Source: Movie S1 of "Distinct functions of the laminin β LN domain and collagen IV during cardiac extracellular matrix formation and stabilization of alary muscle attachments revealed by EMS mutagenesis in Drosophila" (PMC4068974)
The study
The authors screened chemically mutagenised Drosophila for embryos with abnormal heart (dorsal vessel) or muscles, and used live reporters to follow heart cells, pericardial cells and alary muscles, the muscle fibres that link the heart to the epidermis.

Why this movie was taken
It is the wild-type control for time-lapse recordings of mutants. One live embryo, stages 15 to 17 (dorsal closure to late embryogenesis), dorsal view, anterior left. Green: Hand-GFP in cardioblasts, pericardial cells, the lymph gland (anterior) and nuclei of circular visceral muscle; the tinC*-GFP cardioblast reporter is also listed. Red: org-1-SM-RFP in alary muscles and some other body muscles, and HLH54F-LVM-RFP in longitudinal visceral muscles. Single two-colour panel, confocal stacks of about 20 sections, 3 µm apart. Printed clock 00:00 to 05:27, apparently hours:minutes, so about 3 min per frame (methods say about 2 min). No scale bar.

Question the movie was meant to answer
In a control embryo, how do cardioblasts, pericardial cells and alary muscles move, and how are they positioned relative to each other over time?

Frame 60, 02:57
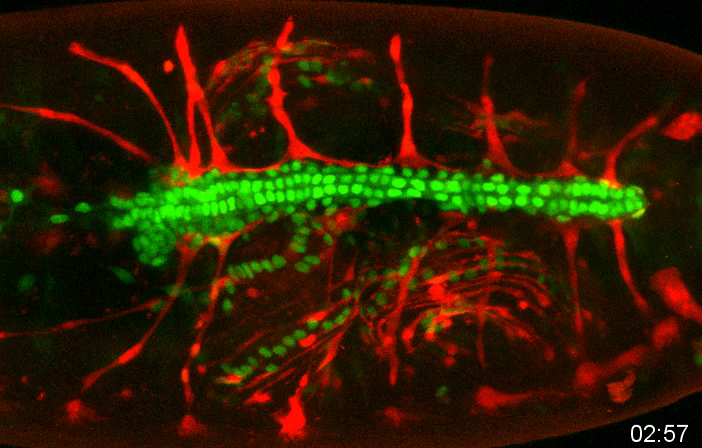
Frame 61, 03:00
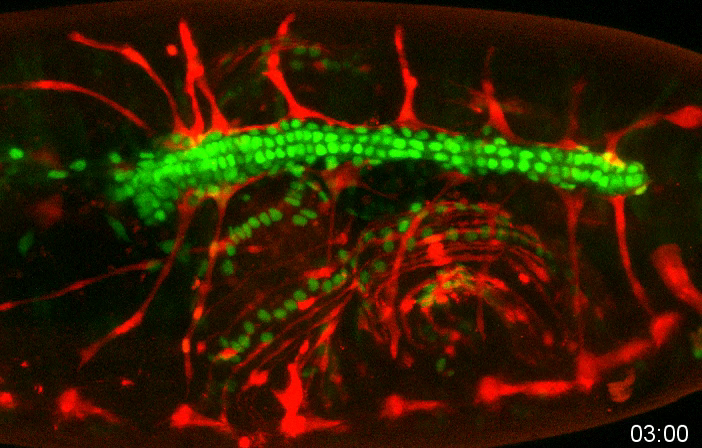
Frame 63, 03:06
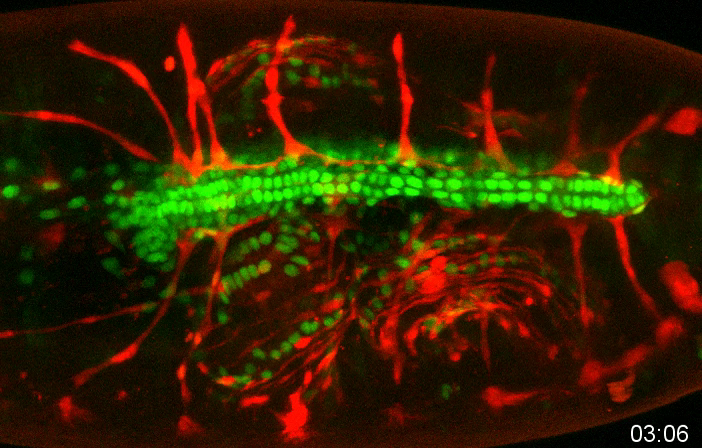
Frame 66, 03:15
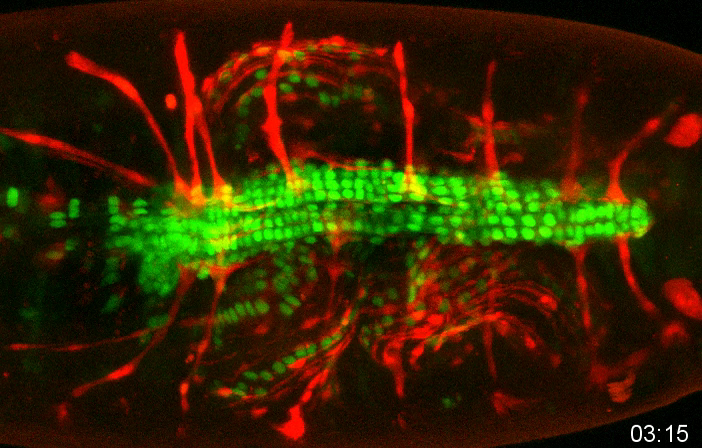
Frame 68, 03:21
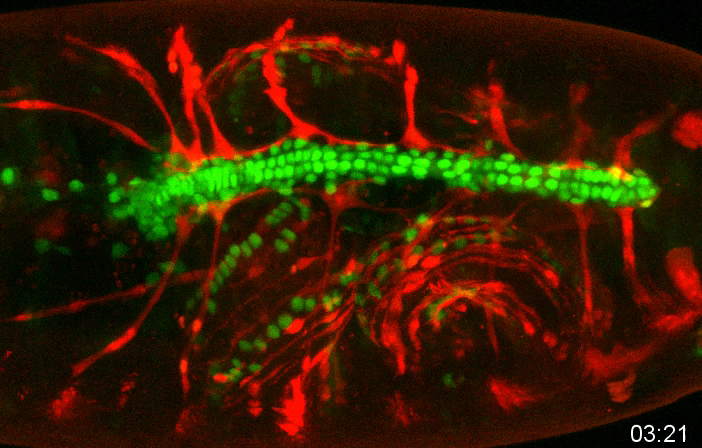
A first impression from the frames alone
A lasting knee and spur divide one alary muscle into two segments with different directions. From about 02:57 a bump appears midway along the muscle. A pointed spur and a bend stay at nearly the same place at 03:27, 03:33, 03:42, 03:51, 04:00, 04:12, 04:27 and 04:48. The knee persists when the heart lies near the midline and movement is small, so neither brief slack nor doubling explains it well. The outer part runs nearly straight inward while the inner part slants tailward. A third attachment, perhaps to nearby visceral muscle, would produce a fixed bend; a bulging nucleus, a side branch or a healed partial tear could also give a spur. At 05:27 a branch-like piece projects from this region, although motion makes it unreliable.

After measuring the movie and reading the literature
Kidney-tubule anchor probably kinks the third heart muscle
In a normal fly embryo, one of the fibres holding the heart to the body wall keeps a bend with small side points at its middle, most probably because the tip of a developing kidney tubule is anchored there, an attachment already described for this muscle.

What is untested comes first: this movie does not label the renal tubule, so the cause of the knee is inferred, and only one muscle in one embryo was measured.

Alary muscles run from the body wall to the heart. Here one on the upper flank runs inward, turns at mid-length, then slants tailward, with small points at the turn. This is real. In frames 70-98 the two parts differ by a median 43 degrees and the middle lies about 23 pixels headward of a straight line; the neighbour behind shows no consistent bend. A tailward point of at least 4 pixels is found in 26 of 29 frames, against 1 of 29 on the neighbour, and a headward one in 25 of 29 against 2. Saw-tooth edges in frames 56 and 67 and the "branch" at 05:27 look like movement between slices. The bend is already 39 degrees at 02:03, earlier than the first reader said; lasting points come later.

The muscle is third of seven, so A3/A4 if the first is A1/A2. Weavers and Skaer showed that anterior tubule tip cells end permanently on the A3/A4 muscle, that contacts deform muscles as the tubule pulls forward, and that the final target grows side extensions. That predicts a headward bend with side points here.

Other embryos give mixed support. Of six other control embryos in the paper's stills, judged by eye, three show a clear knee or headward point on a third muscle (Figs 1A, 5M, 8G), one is mild (1D') and two are not clear (S1A, 4A). In Fig 8G the structure labelled as tubule runs forward from near the third muscle's bend, at low resolution. A mutant, Fig S2C, has a knee with a long headward branch; Fig S2A has none clear. No other movie repeats it (0 of 3).

Against the reading: bends and points occur on other muscles too; the movie's larger point faces tailward; predicted earlier bends of muscles four and five were not seen convincingly; the opposite third muscle is hidden; one mutant bends slightly the other way. Gut pressure may contribute.

The reader's third attachment is supported, but renal tubule is a better partner than gut muscle. A tubule marker with the muscle reporter, and tip-cell ablation, would settle it. The finding is real and its likely cause already published.

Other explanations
1. Fibre draped over or pressed by the rounding midgut, about 12%. For: the bend lies inside the visceral arc; offset partly follows heart position; other muscles bend too. Against: pressure gives a smooth bow and does not explain side points or the discrete branch in Figs 1A and S2C. It may add to the bend.

2. Attachment to longitudinal visceral muscle, about 6%. For: red gut fibres and cells cross or abut near the knee from frame 77 on. Against: most lie outward of the spur, and such fibres cross other muscles without a knee.

3. Slice-motion steps, about 3% for the lasting feature. Against: calm frames, same arc position, absent from neighbour. Likely for frames 56, 67 and 110.

4. Bulging nucleus, about 2%. Rounded swellings elsewhere on the fibres lack points and do not bend the axis; no nuclear marker for these muscles.

5. Healed tear, tracheal crossing, or free side branch, about 2% together. No break or recoil seen. A wavy green tube in Fig 4A, perhaps trachea, crosses several muscles, with a slight bend of the lower third at the crossing, so this is not excluded.

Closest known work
PMC3898071 (Weavers and Skaer 2013), opened, checks: nearest. Same: alary muscle deformed at a tip-cell contact, forward pull, permanent contact on A3/A4, side extensions. Differs: tubules labelled there; deformation described for transient contacts, side extensions in third-instar larvae. Left as new: at most a bend and later side points on the presumed permanent target, followed in one embryo.

PMC10822924 (2024 review), opened, checks: AM-A3 holds the tubule tip and muscles can be deformed by such contacts.

PMC4068974 (source), opened: shape visible in figures, not discussed in passages read.

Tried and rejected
A first spur detector on horizontal rows jumped to gut fibres or other muscles in many frames; replaced by profiles normal to the traced fibre, with a neighbour as control. Gamma-stretched views for a tubule silhouette showed none that could be identified. The opposite third muscle could not be followed. Earlier bends of the fourth and fifth muscles, predicted by the tip-cell account, were looked for by eye in frames 15-40 and not seen convincingly. Frame 110 rejected as evidence of a branch. The idea that only third muscles bend was dropped after Figs S1A and S2A.

